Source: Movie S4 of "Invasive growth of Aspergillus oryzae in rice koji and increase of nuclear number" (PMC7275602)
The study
Rice koji is a solid culture of the filamentous fungus A. oryzae on steamed rice grains, used in sake brewing. The authors use several imaging methods to examine where the fungus is found in grains of different rice types and polishing ratios.

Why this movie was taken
It is live imaging of a cross section of koji made with Y90, the sake rice Yamada-nishiki polished to 90% (outer 10% removed). A companion movie shows Y50 (polished to 50%). Conidia were put on the rice surface and the koji incubated for 7 h before filming. The fungus expresses histone H2B-GFP, a nuclear label (green). The paper describes the rice as red, but here it appears grey, and the printed labels read EGFP and TL DIC (transmitted light). Single panel; fluorescence microscopy, merged Z-stacks. The text says every 10 or 20 min for 14 h; the printed clock ends at 14:39, probably h:min, over 36 frames. Scale bar 200 µm.

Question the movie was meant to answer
How, if at all, does the amount and position of fungal signal in the rice section change over time?

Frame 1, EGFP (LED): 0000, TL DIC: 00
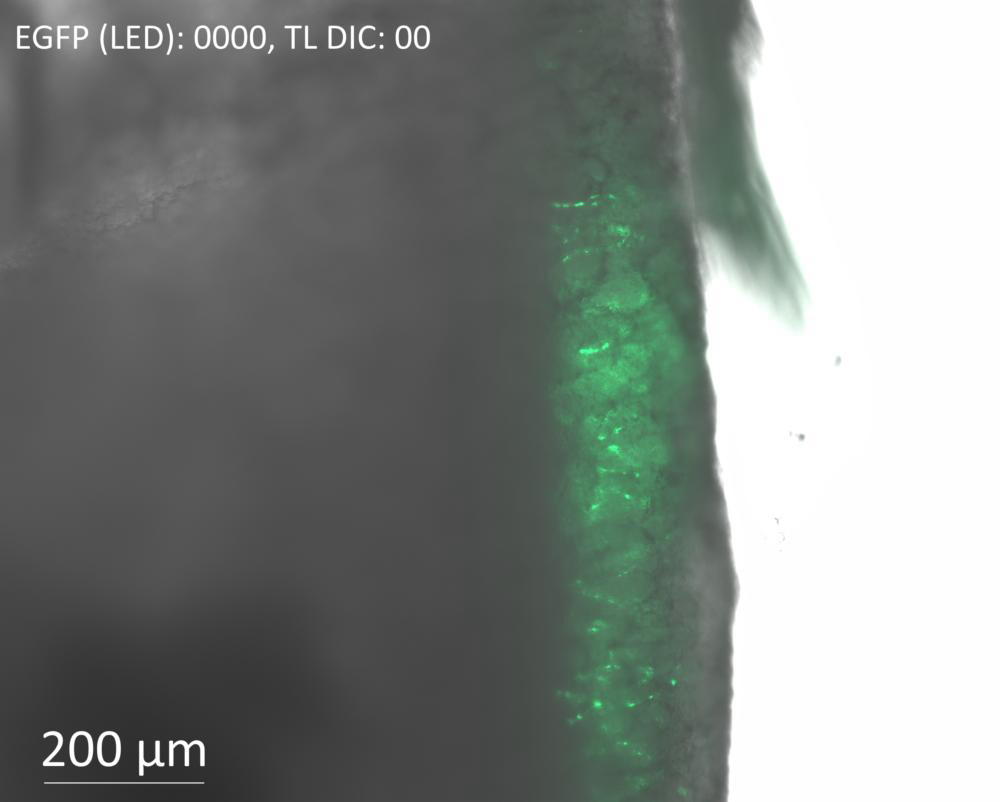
Aspergillus oryzae feeds on steamed rice by growing through it. Conidia germinate on the surface, and hyphae extend at their tips and branch, secreting amylases and proteases that turn gelatinised starch and protein into sugars and amino acids they can absorb. Each hyphal compartment holds many nuclei, so H2B-GFP should mark a hypha as a row of dots rather than a continuous outline. Y90 keeps more of the protein- and lipid-rich outer endosperm than Y50, and the movie asks how far and how densely the fungus occupies this tissue over time.

At clock zero, 7 h after inoculation, the fungus probably already has a foothold in the outer endosperm. Bright H2B-GFP dots and short beaded rows lie mostly about 50 to 190 µm beneath the grain edge, and several rows run inward, as expected of multinucleate hyphae penetrating from the surface. The deeper endosperm shows no distinct nuclei, though the signal's fairly straight inner limit could partly reflect focus or opacity of the thick section. The diffuse glow filling rounded, cell-like blocks is not nuclear in pattern; it is probably rice autofluorescence plus out-of-focus GFP, since the flap of tissue outside the edge glows faintly too. The dots and rows are therefore the better measure of colonisation.

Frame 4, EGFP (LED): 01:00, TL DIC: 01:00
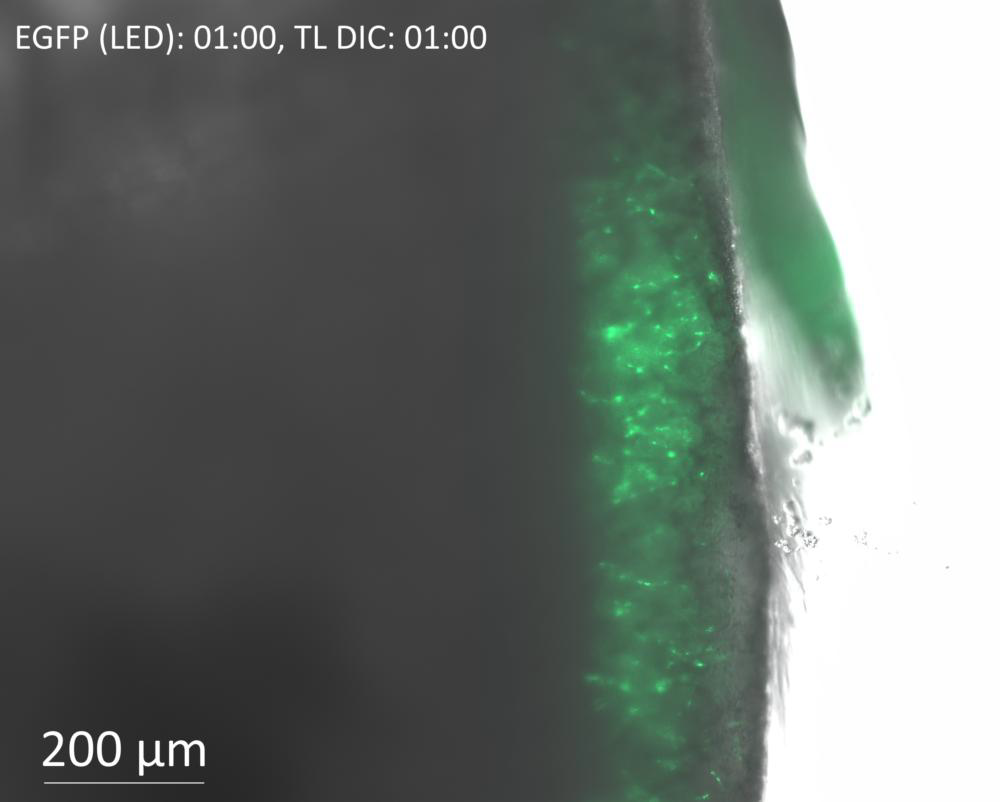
The fungus fills in its existing zone during this first hour, with no clear advance inward. Distinct H2B-GFP dots rise by about a fifth by 00:40, some of them now within about 40 µm of the edge, then fall back as the upper rows blur. Branching and nuclear division probably contribute, but some nuclei may simply have come into and out of focus.

The rice itself is moving. The grain edge shifts outward by about 45 µm, fastest in the first 20 minutes, yet hyphae beneath it shift by 31 to 35 µm and faint texture in the core by roughly 24 µm, and everything slides about 25 µm along the grain. Most of this is therefore drift of the whole section; only about 10 µm is left for swelling of the outer tissue, and tilt could mimic that. The inner limit of signal moves with these hyphae, so it seems tied to the tissue rather than to a fixed optical boundary.

The larger deformation is outside the edge. The glowing tip of the flap reaches about 150 µm farther along the grain, and beyond it granules and a sheet of fine parallel streaks emerge beside the edge. This is probably softened outer endosperm spreading out from beneath the cut face, with released starch; it carries no nuclear dots and cannot be counted as hyphae.

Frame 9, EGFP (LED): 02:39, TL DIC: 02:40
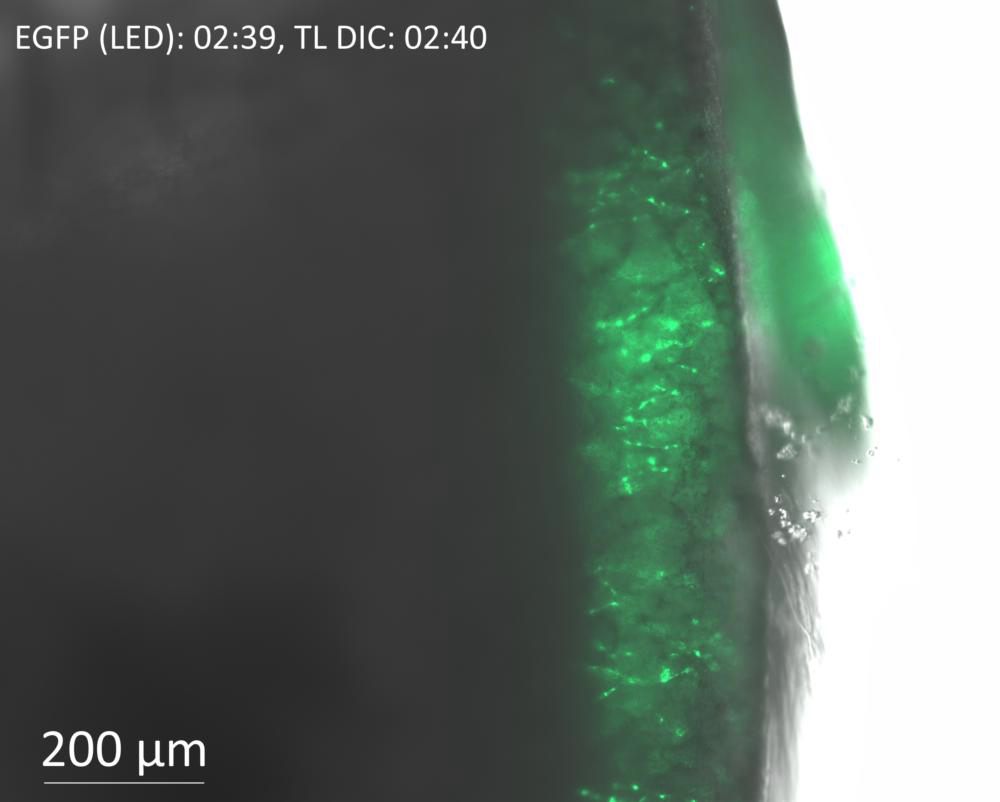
The fungus thickens its network in the outer endosperm without clearly pushing deeper. The inner limit of H2B-GFP stays roughly 200 µm beneath the grain edge, and the core still shows no distinct nuclei. Much of the apparent change comes in one step between 01:20 and 01:39, when rows and rice-cell outlines sharpen together as the grain edge softens: a focus shift, not a burst of growth.

From 01:39 on, the view is steadier, and several beaded rows become brighter and more continuous, with about a quarter more distinct dots by 02:39. This fits nuclear division and hyphal extension within tissue already occupied. Many rows run inward or curve around rounded endosperm cells, so hyphae probably follow softened cell walls, although some may cross cell interiors.

The cut edge has almost stopped moving, but the tissue outside it still changes: the streaked sheet beside it blocks more transmitted light and joins the flap into one translucent outer layer, so softened endosperm is probably still spreading there. The flap's glow roughly doubles from its level at 01:00, which steady autofluorescence alone would not explain; out-of-focus hyphae may be growing there, but no nuclei are resolved.

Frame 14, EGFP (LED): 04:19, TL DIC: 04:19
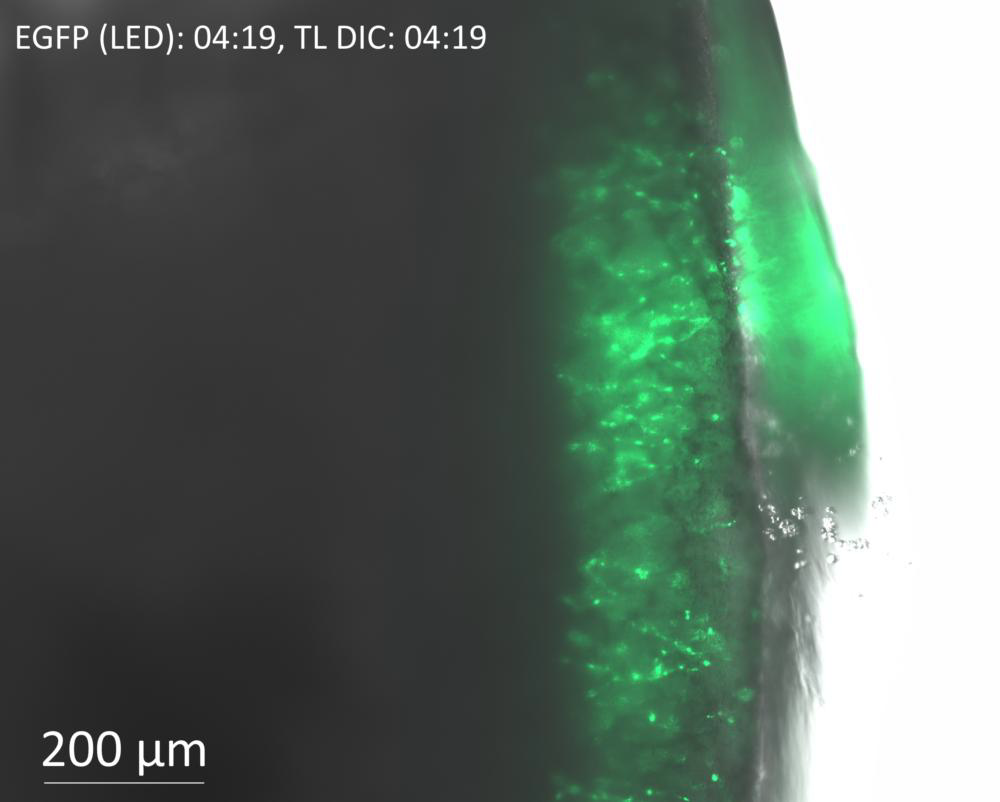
The fungus is now growing at the grain surface as well as inside it. From about 03:19, bright H2B-GFP bodies appear along the edge beneath the flap, where only a hazy patch showed before, then multiply and brighten, and faint streaks fan from them into the flap. At 20 µm or slightly more, they are too large for single nuclei; they are probably germlings or blurred clusters of nuclei in surface hyphae. This supports the earlier guess that the flap's steady brightening is fungal, probably out-of-focus hyphae fed by the sugar-rich surface, although its glow still cannot be counted as nuclei.

Inside, new dots occupy the formerly sparse outer 50 µm, so the network is closing the gap to the surface. The whole section drifts inward by about 11 µm, edge and hyphae together. With that drift removed, the innermost nuclei lie at most about 15 µm deeper along one part of the grain, and elsewhere no deeper than some already seen at 01:39. Small focus changes can account for that, so no inward advance is established. The core remains without distinct nuclei.

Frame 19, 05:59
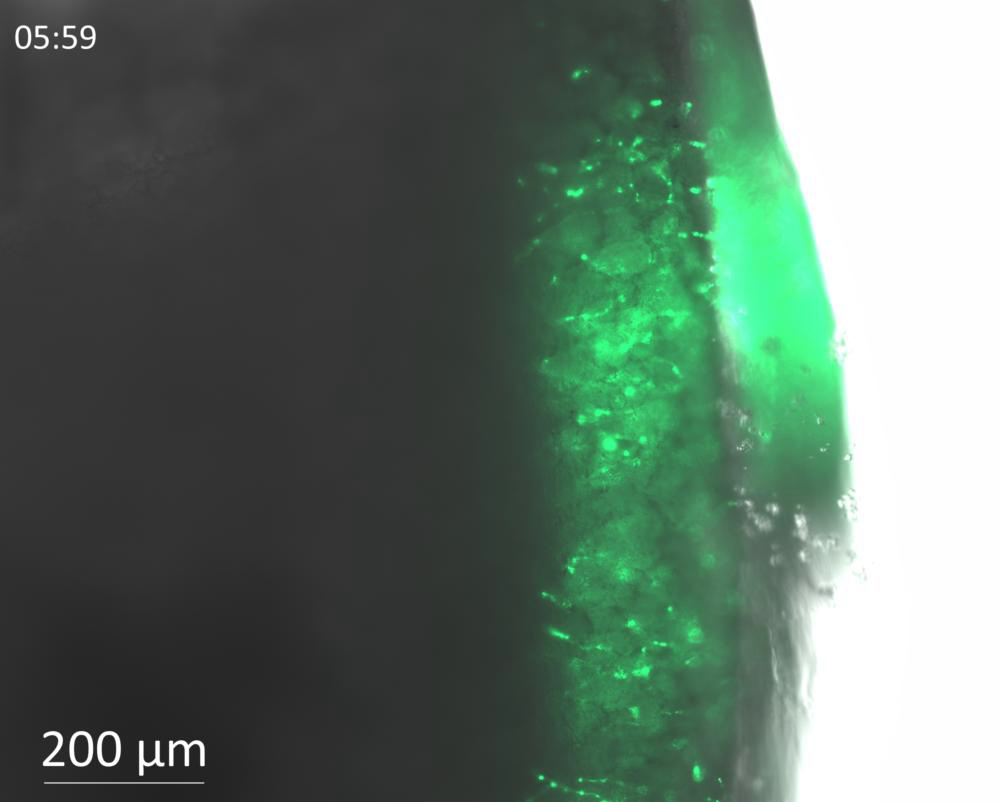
The fungus grows fastest at the grain surface, while no steady inward advance can be detected. Up to 05:39 the flap brightens steadily: two glowing bands, along the grain edge and the outer margin, merge into one saturated mass, and the saturated area more than triples. H2B-GFP dots multiply along the edge and appear farther up it. This strengthens the case for a dense, out-of-focus mycelium there, probably favoured by air and freely available sugars, although no nuclei are resolved within the glow.

The section drifts inward by about 16 µm up to 05:39. At 05:59 recognisable hyphae shift only about 5 µm more, the edge about 12 µm, and a different focal plane appears: endosperm signal dims by about a tenth while cell outlines sharpen, so the new hyphal pattern is not sudden growth or loss. This plane shows rounded endosperm cells with nuclear rows curving around some of them, supporting growth along cell walls. The deepest nuclei now lie roughly 220 to 250 µm from the edge, some 20 µm deeper in the tissue than before. Because that gain arrives in one step with the refocus, these hyphae were probably revealed rather than newly grown.

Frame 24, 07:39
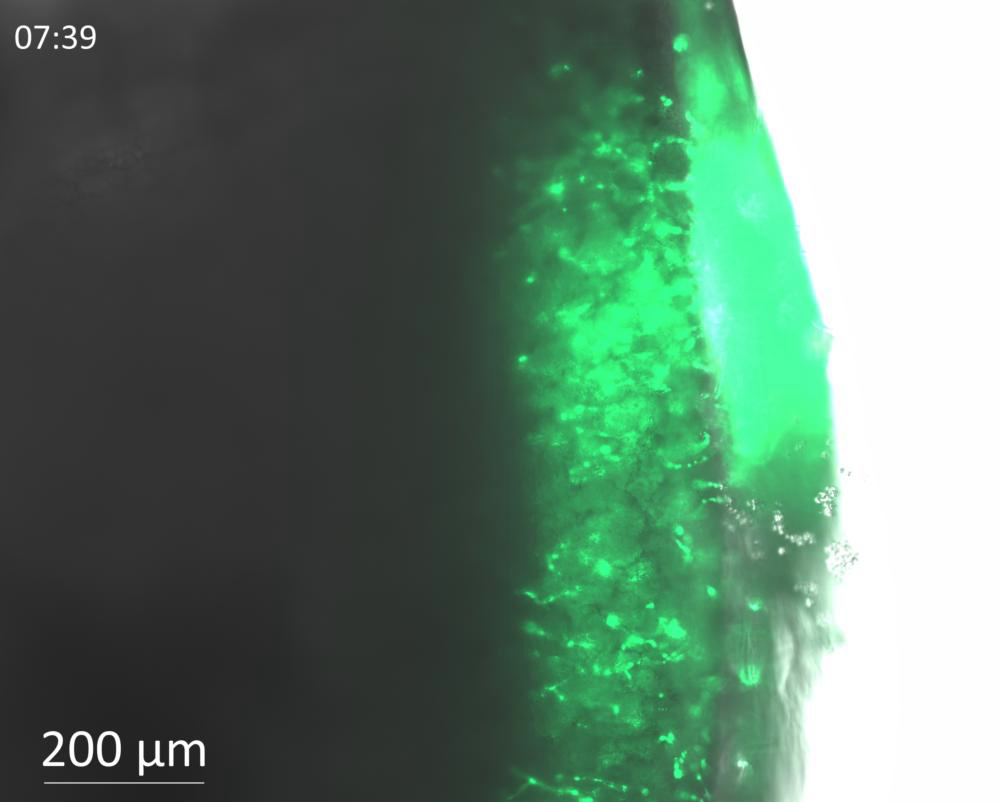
The fungus is now building biomass mainly within the outer endosperm and surface layer it already holds. The focal plane holds and the section drifts smoothly inward by about 25 µm, so hyphae can be followed throughout. Recognisable H2B-GFP rows brighten in place, and mean signal in the outer endosperm rises by about 40% without any step. The gain is probably real: more nuclei through hyphal branching and division, perhaps with more reporter per nucleus. Midway along the grain, dots merge into a patchy mass. Rice autofluorescence alone would not rise like this, so out-of-focus hyphae must now contribute more to the interior glow than first suggested.

Short nuclear rows bridge the edge beside the flap, probably hyphae linking surface and interior mycelium. One rounded body, probably an endosperm cell, stays dark while nuclei surround it, again favouring growth around cells.

The saturated flap spreads along the surface, and separate bodies appear beyond it in the outer layer; one carries fine parallel streaks, probably hyphae fanning out from a new focus. The same deepest nuclei stay put in the tissue at roughly 225 to 250 µm from the edge, so hyphae at the front are not visibly extending.

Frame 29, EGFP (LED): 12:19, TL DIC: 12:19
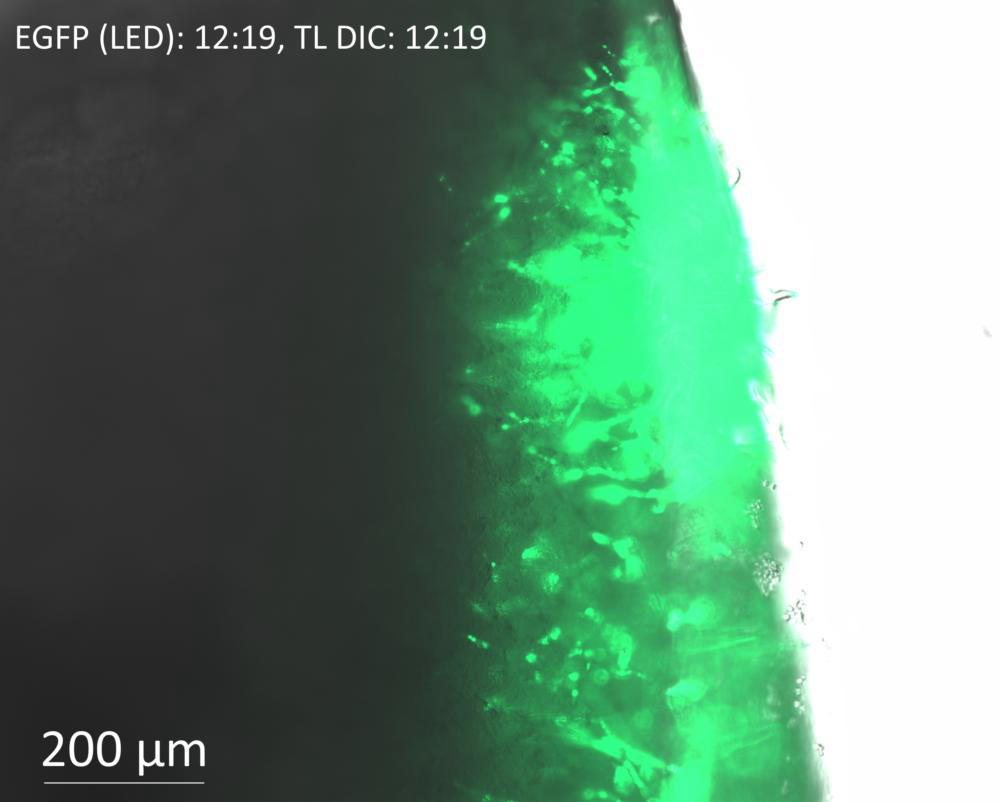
The fungus keeps building biomass at the surface and just beneath it rather than visibly going deeper. Through 08:59, H2B-GFP signal rises steadily in recognisable places: midway along the grain the interior patch saturates and joins the saturated flap, and the surface glow spreads along the outer layer. This is probably hyphal branching with nuclear division, fed by sugars released from starch.

The clock then jumps to 12:19. Hyphae lie about 50 µm farther inward and the outer margin nearly 70 µm, and focus or exposure has changed: the interior is dimmer and its saturated patch smaller, so brightness cannot be compared across the gap. Many structures are still recognisable, and sparser dots do not show nuclear loss. The outer layer nevertheless glows much more, crossed by fine straight streaks. Its margin, smooth at 08:59, now bears thin projections up to about 20 µm long, probably hyphae beginning to emerge from the grain, although loose tissue is mixed with them. Thick, tapering tracts run inward from the edge, probably bundles of hyphae between endosperm cells; thick, nucleus-rich hyphae, known in A. oryzae cultures (PMC12456952), are an alternative.

The deepest nuclei remain about 240 to 260 µm from the edge. Compact, oxygen-poor starch may limit penetration, but the core also blocks transmitted light, so deeper hyphae could be hidden.

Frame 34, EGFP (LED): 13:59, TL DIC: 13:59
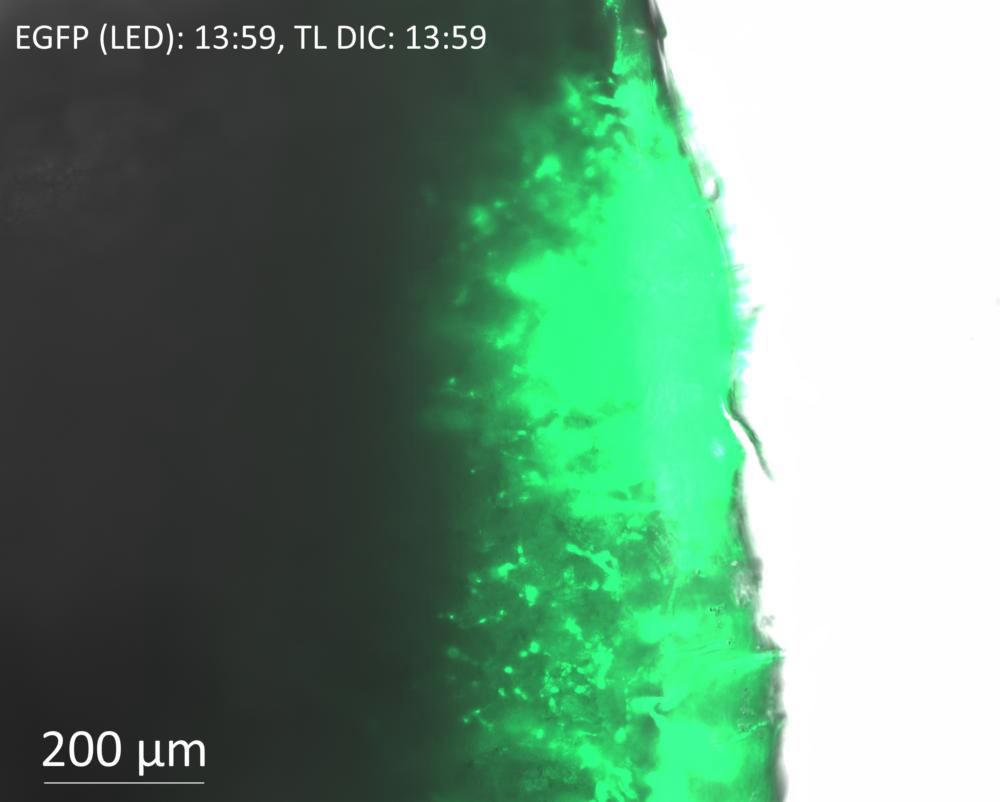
The fungus keeps thickening its mycelium where it already feeds, now catching up in the part of the grain that lagged at 12:19. Hyphae drift inward by about 25 µm and the outer margin by about 33 µm, so the surface layer settles or shrinks slightly, or the section tilts, but landmarks stay recognisable and growth can be followed again. The dark gaps between the thick inward tracts close step by step as they merge with the saturated mass. Farther along the grain, separate H2B-GFP patches in the surface layer spread and join. Branching and nuclear division from existing hyphae probably drive this, though scattered light from the growing mass helps fill the gaps.

The fungus also grows outward. Along the outer margin a few scattered projections become a fringe of fine, tapering spikes, probably hyphae emerging into the space around the grain, as aerial hyphae do, although nuclei are not resolved in them.

Dots multiply in the outer endosperm beneath the surface layer by about a quarter. They sharpen while rows at the opposite end of the field blur, so a slight tilt probably adds to the count there. The deepest nuclei stay in place in the tissue, roughly 240 to 270 µm beneath the edge: colonisation becomes denser, with no visible advance. A sliver lifting from the outer margin carries no distinct nuclei, so it is probably loosened rice tissue.

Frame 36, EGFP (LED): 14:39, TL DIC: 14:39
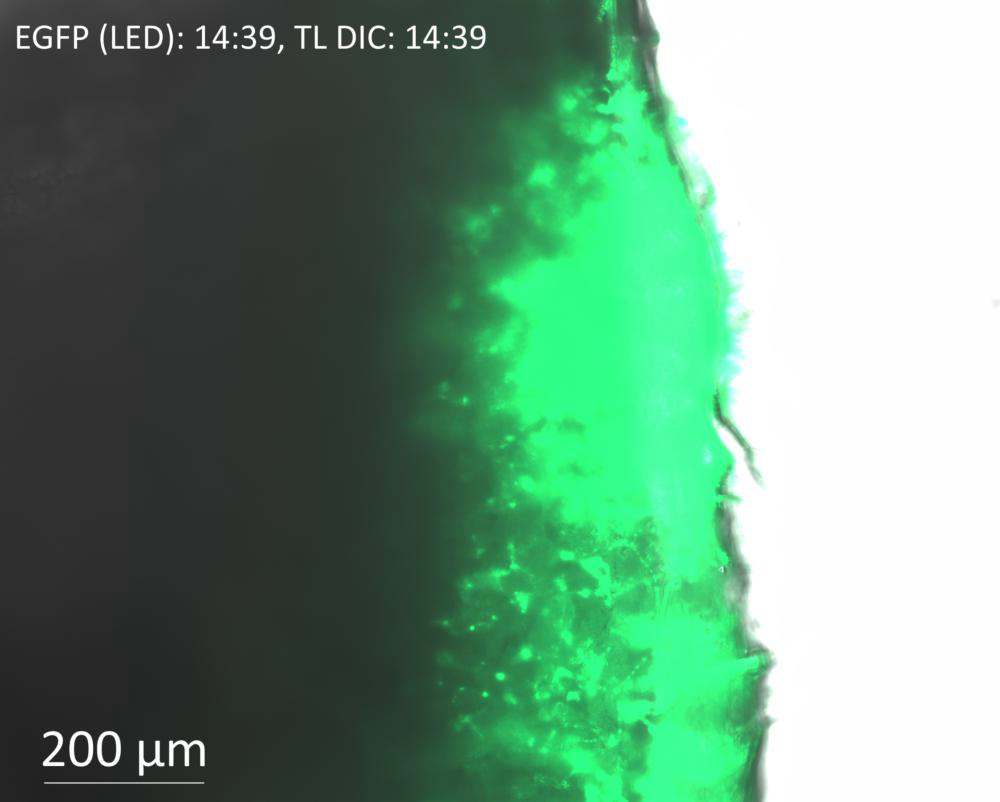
The fungus ends the movie still thickening the band it already occupies. In the surface layer, the two saturated H2B-GFP masses spread toward each other, narrowing the dim gap between them, and the fringe of fine projections along the outer margin persists, probably emerging hyphae. Just beneath the surface, a fine beaded row comes into view, consistent with nuclei along a single hypha. Close by, dots form an arc around a dark rounded body, probably an endosperm cell, again favouring growth around cells. Branching and nuclear division probably drive the gain, but hyphae drift inward by about 11 µm, the margin by about 15 µm, and the nuclei at the far end blur, so refocusing may have revealed some of this detail.

The deepest nuclei keep their place in the tissue, roughly 240 to 270 µm beneath the grain edge. Over the whole movie, fungal signal increases greatly at the surface and in the outer endosperm without a clear inward advance. Diffuse glow does reach farther toward the core as the band brightens, but without nuclei it is probably scattered light. Saturation hides how much mycelium the brightest zone holds, and the opaque core could still conceal sparse, deeper hyphae.

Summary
*Aspergillus oryzae* colonises steamed rice with branching, multinucleate hyphae that secrete enzymes and absorb the sugars and amino acids released. At clock zero, 7 h after inoculation, H2B-GFP nuclei already formed sparse beaded rows in the outer endosperm, to about 190 to 200 µm beneath the grain edge. During the first hour the whole section drifted outward, with perhaps 10 µm of swelling, and softened tissue spread beside the edge as a translucent outer layer. By 02:39 the rows were more numerous and continuous, consistent with nuclear division and branching. From about 03:19, bright bodies appeared along the surface, and the flap filled with glow by 05:39, probably out-of-focus mycelium. Interior rows brightened in place from 05:59, and by 08:59 a saturated interior patch had joined the surface mass midway along the grain. After a gap in the clock, thick tracts ran inward at 12:19 and the outer layer glowed strongly. By 14:39 gaps between tracts had mostly closed, the lagging surface layer had largely filled, and a fringe of fine projections, probably emerging hyphae, lined the outer margin. No distinct nuclei appeared in the core.

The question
The movie answers this partly. Fungal signal increases greatly, most at the surface and in the outer endosperm (compare 00:00, 05:59, 08:59 and 14:39). Its position changes mainly by spreading along the surface, filling occupied tissue and, late, projecting outward. The deepest visible nuclei go from about 190 to 200 µm beneath the edge at 00:00 to 220 to 250 µm at 05:59, but most of that gain arrives in one step with a refocus. Within each later continuous stretch (05:59 to 08:59, 12:19 to 14:39) they stay in place in the tissue within roughly 10 to 20 µm. In the companion Y50 movie, by contrast, visible hyphae advance inward at roughly 75 µm per hour between about 05:00 and 07:30, so an advance that fast among the visible Y90 hyphae is unlikely; slow or hidden growth is not excluded. Diffuse glow spreading toward the core is probably scatter. Saturation prevents a measure of biomass, brightness is not comparable across the gap after 08:59, and the opaque core could hide deeper hyphae.

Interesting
1. Nuclei stop at roughly 240 to 270 µm while density keeps rising (05:59 to 14:39). Compact starch or low oxygen could limit hyphae, or optics could hide them. A confocal view of Y90 koji in the same study also shows nuclei thinning out with depth, but its age is not stated. Low confidence; test by clearing and resectioning grains, with oxygen microsensors.

2. Nuclear rows curve around rounded endosperm cells (05:59), and signal encircles dark bodies (14:39). Hyphae probably use softened walls as routes, perhaps aided by wall-degrading enzymes; in the Y90 confocal movie many nuclei also lie in rows along rice-signal lines that look like cell walls. Moderate confidence; test with wall and hyphal-membrane stains in confocal stacks, and with cellulase or xylanase mutants.

3. Rounded bright bodies about 20 µm across (from 03:19) and thick tracts (12:19) are too large for single nuclei. In culture, A. oryzae forms hyphae over 10 µm thick whose cells can hold more than 200 nuclei, a trait that correlates with high enzyme production (PMC12456952); these could be such hyphae, or simply bundles and defocused clusters. Low confidence; test by high-resolution imaging with H2B-GFP plus a membrane marker, counting nuclei per compartment over time.

